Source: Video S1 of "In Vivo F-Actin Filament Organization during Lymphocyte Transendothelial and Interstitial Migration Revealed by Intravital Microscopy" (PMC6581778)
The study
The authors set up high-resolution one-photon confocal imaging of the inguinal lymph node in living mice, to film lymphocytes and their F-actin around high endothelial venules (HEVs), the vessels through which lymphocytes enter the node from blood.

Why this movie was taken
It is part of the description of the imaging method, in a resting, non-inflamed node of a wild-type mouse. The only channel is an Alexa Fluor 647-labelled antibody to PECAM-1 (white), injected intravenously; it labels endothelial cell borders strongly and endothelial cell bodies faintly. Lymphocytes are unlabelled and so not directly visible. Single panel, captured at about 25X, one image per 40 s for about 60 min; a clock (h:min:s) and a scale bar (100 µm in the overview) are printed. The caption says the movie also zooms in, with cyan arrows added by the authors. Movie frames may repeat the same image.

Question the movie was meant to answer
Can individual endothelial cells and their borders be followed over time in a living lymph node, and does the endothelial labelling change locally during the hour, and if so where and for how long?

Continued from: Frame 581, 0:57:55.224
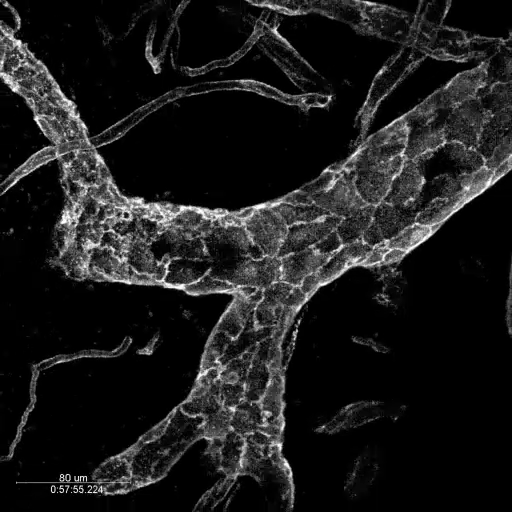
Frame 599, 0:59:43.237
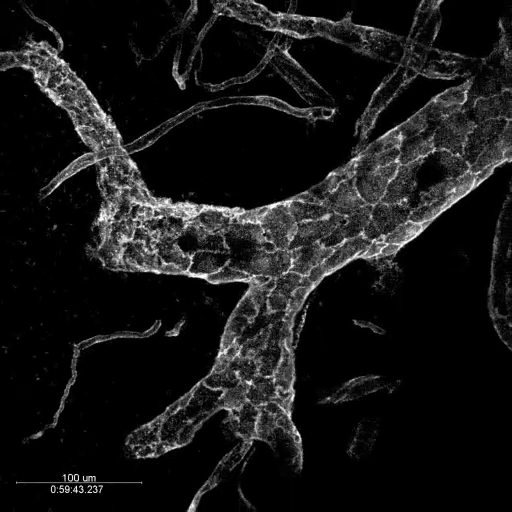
The endothelium finishes the hour with its paving intact and several small openings still changing. In the small-cell mosaic near the tributary, the PECAM-1-rimmed hole is still distinct at 58:13, has lost its dark centre by 58:31 and does not return by 59:43. It now fits one or more passages followed by resealing better than a fixed fold, although a small depth shift remains possible.

The large rounded trunk cell opens again at its border. At 58:31 a gap about 2 µm across lies within about 1 µm of the one that resealed a few minutes earlier, and another shows on the opposite border; the first has no clear dark centre by 59:13, while the second is still visible. In mid-trunk, a dark spot about 3–4 µm across is clear from 59:13 beside a junction where none was evident at 57:55, but the recording ends too soon to test its closure.

Cells around the stepped border and lower fork keep their neighbours. Over the hour, the wall thus combines stable cell arrangement with scattered openings lasting minutes, several of them at sites used before, as expected for routine lymphocyte entry; unlabelled lymphocytes leave that cause inferred. The apparent narrowing is zooming out.

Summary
The endothelium of this resting lymph node venule forms a wall of cells joined at PECAM-1-rich junctions, and it keeps most cell neighbours recognisable for the hour. Small PECAM-1-rimmed openings, roughly 2–6 µm across, come and go in it. They start early: the border of the rounded cell at the lower fork opens near 3–5, 7, 13, 17:30 and 25–26 minutes. As the view enlarges, a ring at the upper wall shows from 31:34 and reseals by 34–35. Between 36 and 50 minutes, gaps open along the lower wall, the neck of the lower branch, the upper wall, the lower trunk's long junction and the narrow vessel's entry, most for 1–3 minutes. Others follow to the end, and some spots are unresolved at 59:43. Closing gaps often leave a bright clump of PECAM-1. In this study's companion recording with labelled lymphocytes, an opening of the same form is filled by a crossing lymphocyte, stays open about two minutes and closes into a bright clump. That probably explains these events, although here no lymphocyte or direction of passage is seen.

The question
The movie answers this mostly, with the cause inferred. Individual cells and borders can be followed: cells around the bend, trunk and lower fork are recognisable at 0:00, 26:09 and 59:43, although some borders leave focus and the large dark trunk areas at the end are probably unimaged wall. Labelling does change locally, mainly at junctions and cell corners. The clearest cases are the upper-wall ring (31:34 to about 34), the branch-neck hole (38:40 to about 40), the lower-trunk gap (41:27 to about 43) and the rounded trunk cell's border (53:13 to about 55). Crossing times of 1.5 ± 0.9 minutes for T cells and 3.0 ± 2.2 minutes for B cells in other lymph nodes (PMC9715433) match these durations. Not every dark spot is an event: a mid-trunk corner spot stays in place all hour, and an oval at the root of the lower branch is nearly as lasting. Sampling every 40 s blurs the durations, and tilted wall makes some sites ambiguous.

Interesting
1. Exits may be reused. The upper wall opens at 32–33 and again at 40–42 minutes within about 1 µm; the branch neck at 39 and 53; the inner end of the long junction at 44 and 51; the rounded trunk cell's border at 54 and 58:31; and the lower fork repeatedly. Hot spots where several T cells cross in turn are known from other lymph nodes (PMC9715433). Confidence: fairly high for repeated opening, moderate for lymphocyte exits. Test: labelled lymphocytes with fast volumetric imaging.

2. A PECAM-1 arc moves inside the large rounded trunk cell from 44:10 to 45:33, near 5 µm per minute, away from any junction. It may be the membrane over a lymphocyte crawling on or under the endothelium. Confidence: high for the movement, low to moderate for the cause. Test: the same view with labelled lymphocytes and a marker of the outer sheath.

3. The tributary has smaller, more densely bordered cells than the trunk, perhaps marking a high endothelial segment. Confidence: fairly high for the pattern, low for identity. Test: PNAd staining, and counting lymphocyte crossings per wall area at equal magnification.

